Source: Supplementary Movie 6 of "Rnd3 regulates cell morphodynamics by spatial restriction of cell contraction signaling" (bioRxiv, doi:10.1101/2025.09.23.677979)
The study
The authors switch Rho-family GTPases on or off quickly in living A431 cells, using light or small molecules, and record how other members of the signalling network respond.

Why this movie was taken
It tests for crosstalk from Rac1 to Rnd3. The cell expresses constitutively active Rac1 (Q61L) that lacks its own membrane anchor, plus a separate plasma membrane anchor. The dimerizer SLF'-TMP links the two; the competitor TMP is used to undo the link. By the methods, dimerizer is added after 10 min of recording (clock zero) and TMP 20 min later. TIRF microscopy shows the area attached to the glass. Three grey panels show the same field: left, the Rac1 construct (mTurquoise2); middle, mCitrine-Rnd3 at low expression, whose brightness is used to read Rnd3 at the plasma membrane; right, mCherry alone as control. 3 frames per min; clock from -10:00 to 39:40 min:s. Scale bar 10 µm.

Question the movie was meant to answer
Does the Rnd3 signal in the attachment area change, relative to control, when active Rac1 is brought to the plasma membrane and when the competitor is added, and if so how and how fast?

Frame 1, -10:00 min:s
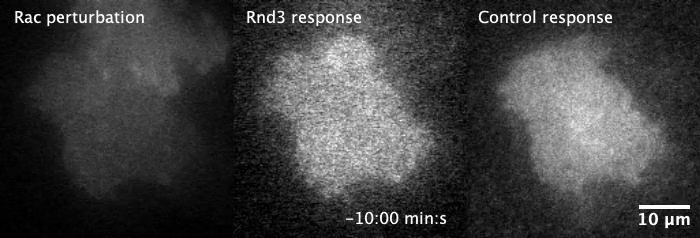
This A431 carcinoma cell carries a Rac1 that is locked in its active state but cut off from its site of action. Q61L blocks GTP hydrolysis, yet without its lipidated tail Rac1 should stay cytosolic, away from the membrane-bound partners through which it normally drives actin assembly and spreading. Rnd3 is an unusual relative: it barely hydrolyses GTP, so other work places its control in expression, lipid anchoring, and phosphorylation followed by 14-3-3 binding, which draws it off the membrane. At the membrane it opposes RhoA, partly through p190RhoGAP, and so lowers contractility. The experiment asks whether active Rac1 arriving there shifts Rnd3 between membrane and cytosol.

Before dimerizer, the Rac1 construct is dim and diffuse across the attachment area, with only faint brighter patches, as expected for a mostly cytosolic pool; it also extends into what are probably neighbouring cells. Rnd3 covers the whole footprint of the cell, noisy because so little is expressed. It is relatively strong in a lobe at one end where mCherry is weaker, perhaps through membrane enrichment, though cell overlap could contribute. mCherry fills the footprint smoothly, reporting cytosolic volume near the glass, so a Rnd3 change it does not share would suggest redistribution rather than altered attachment.

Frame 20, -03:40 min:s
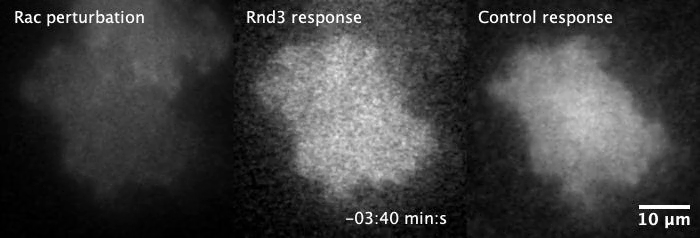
The cell remains in its resting state: without dimerizer, locked-active Rac1 stays dim and diffuse, showing no visible build-up at the attachment area. Activity in the nucleotide sense evidently isn't enough to put it at the membrane, as expected without its anchor.

The margin is not static, though. One flank creeps outward by a micrometre or two over these six minutes, in both the Rnd3 and mCherry signals, so the cell probably shifts its adherent edge through ordinary protrusion by its endogenous Rho GTPases. Because both signals move together, this is a change in contact area, not Rnd3 recruitment.

Rnd3 in the end lobe has become more even with the rest of the footprint, while mCherry there is slightly stronger. That weakens the earlier idea of stable membrane enrichment in the lobe; local changes in membrane folding or closeness to the glass could explain it. Overall, Rnd3 shows no clear cell-wide rise or loss, giving a fairly steady baseline.

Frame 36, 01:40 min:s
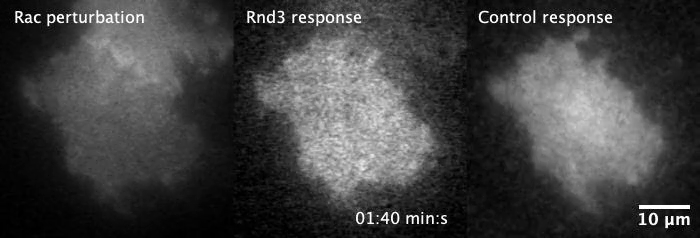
Active Rac1 is starting to reach the plasma membrane. Up to clock zero the construct is as dim as before; it begins to rise by 00:20 and by 01:40 it has made about 30% of the gain it will need to fill the anchor, across the attached footprint and in the probable neighbours. The cell-permeable dimerizer is presumably entering and tethering cytosolic Rac1 to the anchor, which concentrates it near the glass. mCherry shows no matching rise, so closer attachment is an unlikely cause. The strongest Rac1 signal forms a ragged band where this cell meets its neighbour; overlapping membranes or early ruffling could both add signal there.

Rnd3 is already turning down. It had drifted up by about 5% in the last minutes of baseline and stayed high until about 00:40, then lost about 8% within a minute, more in the neighbour-facing half, while mCherry lost only about 2-3%. The loss so far only cancels the earlier drift, so it is still weak evidence, but its timing, roughly 40 s behind the first Rac1 gain, is what negative crosstalk would produce. The margin facing the neighbour has become more notched, with a small projection, but this remodelling was already under way by clock zero and so cannot be credited to recruited Rac1.

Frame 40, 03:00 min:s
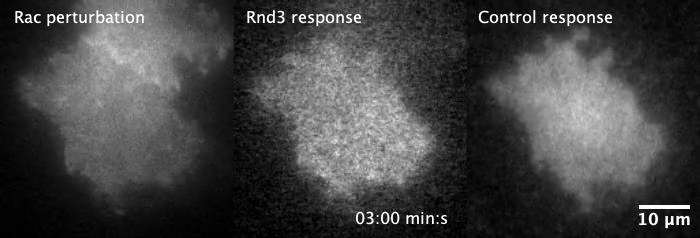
Active Rac1 loads fast onto the plasma membrane, and Rnd3 leaves it almost in step. Rac1 has made about 60% of its gain across the whole attached footprint, including the previously dim end away from the neighbour, while mCherry stays level. The footprint's edge also sharpens in the Rac1 signal, as expected when a cytosolic protein becomes membrane-bound. The bright band at the neighbour border persists but shifts shape, fitting overlapping, ruffling membranes.

Rnd3 is now about 13% below its late baseline over the cell, with the larger loss in the half toward the neighbour, and mCherry shows only a 2-3% dip. Rnd3 is therefore probably leaving the basal membrane, within about two minutes of the first decline. Simple Rac1 suppression of RhoA and ROCK would not explain this, because ROCK phosphorylation is one of the steps that releases Rnd3. In most A431 cells, though, Rac1 activates Rho (PMC10724141), so a route through Rho, ROCK and 14-3-3 capture of phosphorylated Rnd3 (PMC3690454) is possible; another kinase or altered membrane trafficking could also act.

The neighbour-facing margin grows more small projections, perhaps helped by Rac1-driven actin assembly, but without clear overall spreading.

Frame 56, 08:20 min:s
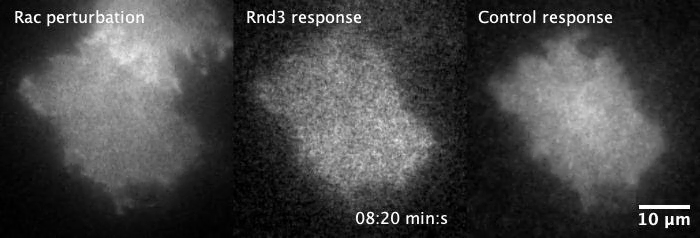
Rnd3 has left the basal membrane to a clear extent and is at about its lowest level. After its rapid first fall it holds briefly near 04:00, then drops again to about 15% below its average baseline by 07:00-08:20, following roughly an exponential with a time constant near 2 min. mCherry falls only about 4% over the same footprint, so reduced attachment or cytosolic volume near the glass can't explain the loss, and mCitrine did not fade during the baseline, so bleaching is an unlikely main cause.

The loss is uneven: the half toward the neighbour has lost about a fifth of its Rnd3 and the far half about a tenth. The regions that gained most Rac1 signal are those that lost most Rnd3, which fits a local, dose-dependent effect of Rac1, although the neighbour's overlapping membrane inflates the Rac1 signal there.

Active Rac1 passed most of its loading before 04:00 and now gains slowly, while its bright border with the neighbour broadens and shifts, fitting overlapping or ruffling membranes. Rnd3's loss trails Rac1 loading by well under two minutes, which allows a short pathway such as phosphorylation with 14-3-3 capture, or endocytosis. Losing Rnd3 could relieve its restraint on RhoA, but no RhoA readout is shown. The edges reshape locally without net spreading.

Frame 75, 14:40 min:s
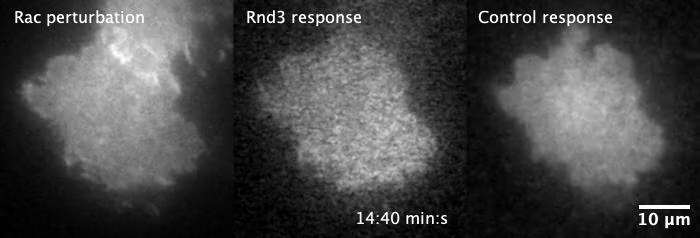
Rnd3 at the basal membrane has stopped falling and holds a new, lower level while active Rac1 stays loaded. From 08:20 it loses nothing further beyond noise in either half of the cell, and if anything regains a per cent or two. The half toward the neighbour remains the poorer in Rnd3 and the far half the richer, a contrast that mCherry doesn't share. Rac1 still gains about 10% and is then close to saturation, so Rnd3 reached its floor somewhat before Rac1 finished loading. A floor well above zero would fit a balance between membrane release and return, or a pool that does not respond.

The cell's edge is now changing in a more Rac-like way: narrow points give way to broad, rounded lobes in both the Rac1 and mCherry signals, probably lamellipodia built by branched actin. The flank beside the neighbour advances by about 2 µm. At the far end, a thin tail withdraws by about 12:40, so total footprint hardly grows. At the neighbour border, Rac1 condenses into bright, curved folds that change shape between frames, strengthening the case for ruffling, though overlap may still contribute.

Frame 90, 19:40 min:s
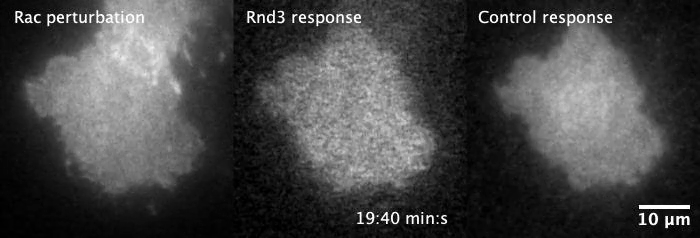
Rnd3 seems to have settled at its lower level at the basal membrane while active Rac1 stays loaded. Rac1 is almost level across the footprint, as expected near saturation of the anchor, and Rnd3 varies little beyond its noise, which strengthens the case for a plateau. Rnd3 is still strongest at the far end, though the contrast with the neighbour-facing half is a little softer. A steady level would fit balanced membrane release and return better than continuing bleaching.

The cell keeps remodelling its edge. Toward the neighbour, the notches beside a narrow projection fill in by about 16:20, leaving a broad, tapering protrusion marked by both mCherry and Rnd3, while the adjoining flank draws in, so there is little net spreading. Rac1's compact folds there loosen into a mottled patch over the advancing protrusion, consistent with shifting ruffles and cell overlap. This is the last state before TMP, the reference for testing reversibility.

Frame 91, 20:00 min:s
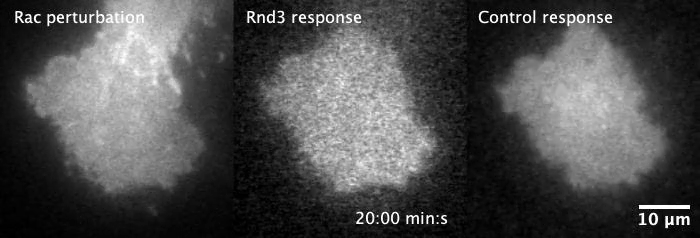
The system is disturbed at the clock time when TMP is added, and this frame cannot yet show whether Rnd3 is returning. Within one 20 s interval all three signals brighten together over the footprint: mCherry by about 7%, Rac1 by about 11% and Rnd3 by about 16%. A jump shared by the cytosolic control is not recruitment; adding the solution probably shifted focus, illumination or the membrane's distance to the glass. The study's companion movie with recruited Rho shows a similar jump in all its channels at the same clock time.

Active Rac1 has not visibly left the plasma membrane, and its folds at the neighbour border stay crisp, so TMP has not yet released much of it. Rnd3 does rise about twice as much as mCherry, most strongly in the neighbour-facing half that had lost most, which softens the contrast between the two halves. That excess could be the first return of Rnd3 to the membrane, or a larger response of membrane-bound mCitrine to the disturbance. It counts as recovery only if it outlasts the shared flash.

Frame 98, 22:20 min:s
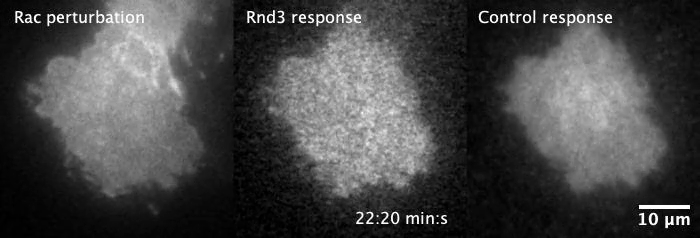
Rnd3 is returning to the basal membrane as TMP begins to release active Rac1. The shared brightening seen at 20:00 fades by 20:40: mCherry and Rac1 drop back to their earlier levels and Rnd3 loses part of its jump. Rnd3 does not fall all the way, though. It stays about 10% above its level before TMP, while mCherry is unchanged, which restores roughly two thirds of what had been lost. The gain is greatest in the neighbour-facing half, where loss was greatest, a pattern that a uniform optical offset would not produce. In the companion Rho movie, Rnd3 returned to about its previous level by 20:40, so adding TMP need not leave a lasting offset by itself.

Rac1 is down by only about a tenth of its recruited amount, across both the footprint and the neighbour border, with mCherry nearly level. TMP is presumably displacing the dimerizer from its TMP-binding partner. Rnd3 thus regains ground faster than Rac1 is lost; a response that is saturated at high Rac1 should lag instead, so some direct effect of the addition cannot be excluded.

Folds at the neighbour border are fainter but still reshaping, so ruffling outlasts the first release. A side lobe draws in by about a micrometre in both Rnd3 and mCherry, perhaps as Rac-driven protrusion weakens, though earlier edge movements were similar in size.

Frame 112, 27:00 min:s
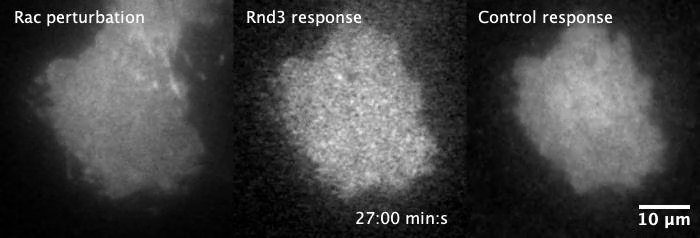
Active Rac1 keeps leaving the plasma membrane: about 70% of the recruited amount remains, falling steadily across the footprint and the adjoining neighbour, while mCherry stays almost level. At the neighbour border, the curved folds thin and break up, leaving a few streaks and small bright spots. Ruffling is therefore probably subsiding as active Rac1 is lost, although simple dimming of overlapping membranes would contribute.

One flank now draws in by about 2 µm, seen in mCherry and the Rac1 signal, leaving faint Rac1-positive remnants outside it, probably retraction fibres still stuck to the glass. Weaker Rac-driven protrusion, or contractility gaining the upper hand, could explain this withdrawal.

Rnd3 keeps the level it regained after TMP and sits close to its average before dimerizer, with at most a small further gain over these five minutes. Its lasting separation from mCherry, long after the brief flash at TMP addition, supports real return to the membrane. Most of that return came early, while Rac1 declined steadily, so Rnd3 does not simply mirror the amount of Rac1 left.

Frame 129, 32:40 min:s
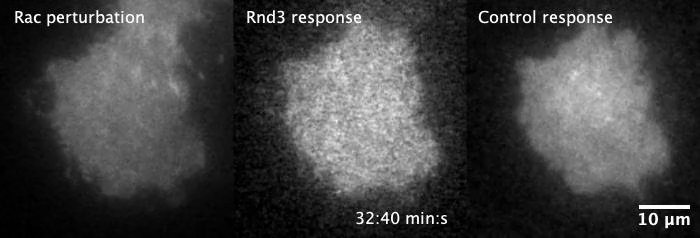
Active Rac1 goes on leaving the plasma membrane slowly, and about half of the recruited amount is still there more than 12 min after TMP, down from about 70% at 27:00. The fall spans the footprint and the neighbour, while mCherry holds level, so loss of attachment is not the cause. Such a slow tail would fit gradual competition for the dimerizer, with residual tethering; mTurquoise2 bleaching should add little, since the signal did not fade during the ten minutes before dimerizer.

The folds at the neighbour border fade into weak patches, consistent with subsiding ruffling. The flank that had been retracting draws in by roughly another micrometre, its rounded lobe turning angular, and the remnants outside it fade. Elsewhere mCherry shows small outward bulges, including one beside the neighbour-facing protrusion, so the cell is remodelling its edge rather than contracting as a whole.

Rnd3 remains at about the level it had before dimerizer, now fairly even across the footprint and without a trend beyond noise. The half toward the neighbour, which had lost most, has regained most, so the map of Rnd3 loss has largely been erased while much Rac1 is still tethered. Rnd3 may respond only above a certain Rac1 level.

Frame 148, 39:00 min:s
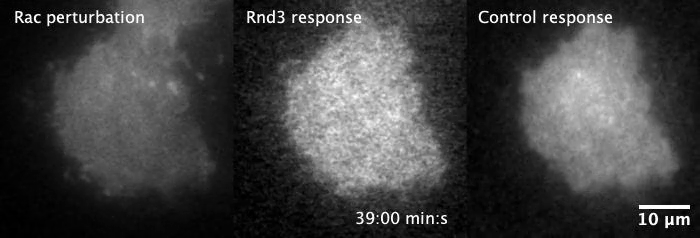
Rnd3 edges up further as active Rac1 nears the end of a slow, incomplete release. Rnd3 gains about 5% after 32:40, more in the neighbour-facing half, against about 1% for mCherry, and ends slightly above its average before dimerizer. Rac1 falls from about half to a little under 40% of its recruited amount, so this late gain could be the tail of reversal. Rnd3 also drifted up before any dimerizer was added, however, so slow drift is an equally good explanation for this part.

At the neighbour border, Rac1 is left in a few compact spots that have kept their places since about 27:00 as the folds around them faded. Such immobility fits membrane remnants or collapsed ruffles fixed to the glass better than moving vesicles.

The cell becomes more polarised in shape. One far-end corner pushes out by about 2 µm, mostly after 36:00, while an angular corner on the opposite flank rounds off between 36:00 and 38:00. That corner loses mCherry but leaves faint Rac1 and Rnd3 signal outside the new edge, as expected for thin, membrane-rich retraction fibres. Endogenous GTPases could drive this as well as residual Rac1.

Overall, Rnd3's loss after Rac1 recruitment and its lasting return after TMP, both against a nearly level control, support reversible negative crosstalk in this cell.

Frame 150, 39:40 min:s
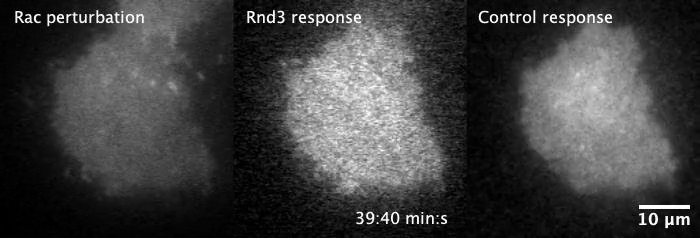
The system does not visibly change over these last 40 s. Residual active Rac1 stays on the membrane of this cell and its neighbour, Rnd3 holds its recovered level across the footprint, and mCherry is level within noise. The streaky grain in the final Rnd3 image is noise, not a new membrane pattern.

The far-end corner that pushed out after 36:00 keeps its position, so that protrusion has paused or is too slow to detect here. The compact Rac1 spots at the neighbour border also stay in place, which fits collapsed ruffles or membrane remnants stuck to the glass better than freely moving vesicles, though docked vesicles remain possible.

The recording therefore ends with Rnd3 fully back at the basal membrane while more than a third of the recruited Rac1 is still tethered. Both the minutes-long fall after dimerizer and the lasting return after TMP stand out from mCherry, but the return outpaced Rac1 release, so the two are not linked in simple proportion.

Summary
Rac1 Q61L is locked active but needs membrane anchoring to signal, and Rnd3, which opposes RhoA, works from the membrane too. Before dimerizer, Rac1 stayed dim and Rnd3 fairly steady, with a slight late rise. Rac1 began to load by 00:20, made about 70% of its gain by 03:40, then loaded slowly to near saturation by 14:40. Rnd3 turned down about a minute after dimerizer, was clearly lower by 03:00 and reached its floor, about 15% below average baseline, by 07:00–08:20, while mCherry lost about 4%. Rnd3 therefore probably left the membrane, perhaps through phosphorylation and 14-3-3 capture or through endocytosis.

Bright Rac1 folds, probably ruffles, formed at the neighbour border, and by 14:40 the edge had rounded lobes, without much net spreading. At 20:00 all three signals flashed up together, a disturbance from adding TMP that faded by 20:40. Rnd3 alone stayed raised, about 10% above its level before TMP, and matched its average baseline by 28:00–33:00. Rac1 left slowly, about half remaining at 32:40 and over a third at the end, as the folds faded and one flank withdrew. The cell ended more polarised.

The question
Yes. After active Rac1 was recruited, Rnd3 fell relative to mCherry, starting at about 1 min and reaching its floor by 07:00–08:20 (compare 00:40, 03:00 and 08:20). After TMP it came back: about two thirds of the loss had been regained by 20:40–22:20, and essentially all by 28:00–33:00 (compare 19:40, 22:20 and 39:00). This supports reversible negative crosstalk from Rac1 to Rnd3. The flash at 20:00, shared by mCherry and seen in the companion Rho movie, must be set aside when judging the return. Two limits remain: Rnd3 returned faster than Rac1 left, and Rnd3 also drifted up before dimerizer, so the late gain after 33:00 may be drift. The study's photoactivatable Rac1 movie supports the conclusion by another route: Rnd3 fell by about 40% during light and recovered within about 4 min of its end, with a flat control. One noisy cell without an inactive-Rac1 control cannot establish specificity alone.

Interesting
Rnd3 loss was uneven, about a fifth in the neighbour-facing half and a tenth in the far half, and tracked where most Rac1 signal was gained; the same regions regained most after TMP. A local, dose-dependent effect of Rac1 could explain this, but the neighbour's membrane adds Rac1 signal there. Confidence is moderate for the pattern, low for the cause; compare isolated and touching cells with a membrane marker, and test a Rnd3 mutant that cannot bind 14-3-3.

Rnd3 recovered while much active Rac1 was still tethered. The response may need a Rac1 level above a threshold, or may adapt. In most A431 cells Rac1 activates Rho (PMC10724141), and ROCK phosphorylates Rnd3 for 14-3-3 capture (PMC3690454), so a transient Rho pulse could be the link. Confidence is low; image a Rho sensor beside Rnd3, titrate dimerizer and inhibit ROCK or PKC.

As Rac1 was released, folds at the neighbour border faded to compact spots that stayed put from 27:00 to 39:40. These are more likely adherent remnants or collapsed ruffles than moving vesicles. Confidence is moderate for their immobility, low for identity; test with membrane dye and endocytic markers.

